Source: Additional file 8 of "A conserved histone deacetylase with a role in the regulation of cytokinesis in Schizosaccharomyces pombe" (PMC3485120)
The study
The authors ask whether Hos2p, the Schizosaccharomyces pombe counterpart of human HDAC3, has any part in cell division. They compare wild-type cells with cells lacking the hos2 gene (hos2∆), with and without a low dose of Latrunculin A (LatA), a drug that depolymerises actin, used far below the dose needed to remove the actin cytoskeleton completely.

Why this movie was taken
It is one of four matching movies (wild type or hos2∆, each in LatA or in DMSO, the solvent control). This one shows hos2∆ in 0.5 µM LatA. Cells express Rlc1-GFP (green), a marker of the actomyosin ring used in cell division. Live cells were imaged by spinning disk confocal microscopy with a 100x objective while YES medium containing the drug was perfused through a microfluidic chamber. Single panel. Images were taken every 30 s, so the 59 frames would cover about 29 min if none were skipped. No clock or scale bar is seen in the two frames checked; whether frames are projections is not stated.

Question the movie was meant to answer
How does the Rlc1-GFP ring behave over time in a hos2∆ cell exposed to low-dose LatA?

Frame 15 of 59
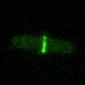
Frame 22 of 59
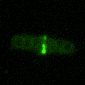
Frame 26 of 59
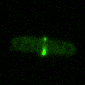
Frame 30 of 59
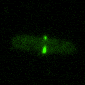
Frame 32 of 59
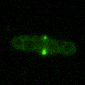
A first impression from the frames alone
The retreating end swings sideways out of the ring line, like a free end. Frames: the inner end lies slightly toward one cell half at frames 20-22, leans toward the other half at frame 24, hooks back as a bent end at frame 25 and is straight by frame 26. The mass at the cell edge stays put and the cell outline barely moves. Inference: an arc held under tension between two anchors should stay in line, whereas a severed or slack end can swing. This would be mechanical evidence for breakage that does not depend on brightness. The notes mention only a brief bend.

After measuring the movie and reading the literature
Sideways flicker does not prove snapped ring
In the single cell filmed, the inner end of the shrinking myosin mass sits up to one pixel to one side in a few frames, which is more than photon noise, but too small, too one-sided and too entangled with a change of focus to show that a snapped ring end was swinging free.

A contractile ring held between two anchors should lie straight; a cut end may flop. The first reader saw the inner end of the shrinking myosin mass swing to both sides and took it as mechanical evidence of breakage. This is one event in one cell, with no second broken ring to compare.

Part of it is there. Relative to the anchored base the tip lies 0.4-1.0 pixel to the left in frames 20, 21, 22 and 25; all four lie outside what simulated noise gives a straight arc. The cell does not rotate. But the tip never goes clearly to the other side: frame 24 is back on the line, as are 17, 18, 23 and 26-33. It is a one-sided flicker at or below optical resolution, with a saturated core. Cutting the intact ring artificially gives offsets up to -0.79, covering three of the four frames. End scatter in frames 20-25 is still more than twice that of intact ends here and in three other movies, but none of those rings breaks.

Focus confuses the picture. The visible cell width makes its largest step of the movie, 1.4 pixels, at frame 20, and two of the control movies show that an intact ring can look like two separate spots. I tested whether focus drives the flicker and it mostly does not: only one of six large tip jumps falls on a width step of a pixel or more, and the two do not correlate. Nor does focus explain the gap, because the middle of the ring stays dark when the width returns to about 14 pixels. So myosin loss is probably real, in line with the paper's fragmentation in 8 of 8 cells.

What remains is a choice the movie cannot make. The irregular, beaded end of a disassembling arc would look like this (my preference, about even odds); so would a small real bend. The step from 24 to 25 looks like signal moving from right to left; 25 to 26, once the 1.8-pixel body shift is allowed for, looks more like loss on the left. The two-strand version finds no support in tip width. Even a real bend would not prove breakage.

The paper arrows the gap and says nothing of a bend; Additional file 2 shows no ring. Free ends of a severed fission yeast ring fluctuating over seconds are already described by Wollrab and colleagues. Only the drug and mutant setting would be new, and it is not shown. Z-stacks every few seconds, on several cells, would decide.

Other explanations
1. A slack or severed end really bends (first reader). About 22%. For: 4 of 4 left frames exceed simulated noise; base steady (sd 0.06); 24-25 looks like mass transfer. Against: one-sided; n = 1; at or under resolution; 30 s sampling; the still-present stub shows no swing in f26-33; bending would not by itself prove breakage.
2. Focus shift as the main cause. About 18%. For: largest width step of the movie falls at f20. Against: only 1 of 6 tip jumps coincides with a step of at least 1 px; no correlation; cell swelling is not excluded as a cause of slow widening, though a one-frame step makes it unlikely (inference).
3. Photon noise, codec or saturation alone. About 7%. For: clipped core, repeated pixel values. Against: simulated sd 0.09, though codec and clipping are only partly modelled.
4. In-plane rocking or drift. About 3%: axis steady, offset measured relative to base.

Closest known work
Nearest: PMC4932180 (Wollrab 2016; text opened; movie not viewed). Supplementary Movie 8: a fission yeast ring portion spontaneously detached and severed, whose two free ends fluctuate over seconds; read as non-contractile because a contractile detached part would retract and straighten. Same: Rlc1-labelled ring, free-end wobble as mechanical evidence. Differs: no hos2 deletion, no low LatA, break directly seen. What would be left as new is only the setting (hos2-delete, 0.5 uM LatA), and that is not established here. It also reports that laser-cut rings heal within seconds without constriction.
PMC10890238 (review; opened): cites Moshtohry 2022, where cut rings recoil, more and more slowly after Cdc15 depletion; not opened itself.
PMC5584170 (Chew 2017; opened): LatA turns Rlc1 into clusters in S. japonicus; ghosts show clustering with ring breakage.
PMC5068959 (opened): low LatA, fragmented septa in fixed cells.
PMC7511234 (opened): low LatA disassembles the ring; no free-end motion in passages read.

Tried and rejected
Focus as the trigger of each jump: rejected as the main cause (1 of 6); this withdraws the "artefact" label of my first draft. Chord to the upper spot as reference: same left offsets, dim rows noisy. Sagitta of the whole mass: f20 and f25 (-0.38, -0.39) no larger than the intact ring (-0.48 at f12), over a shorter length. Tip width as a two-strand test: no support. Edge sharpness and upper-spot brightness: no correlation with the offset over f16-31. Dividing-cell width in S6 and S7: estimator failed (39 of 45 and 99 of 100-odd frames undefined), so only one bystander cell serves as width control. Duplicate frames: none. One script failed, rerun as a check.

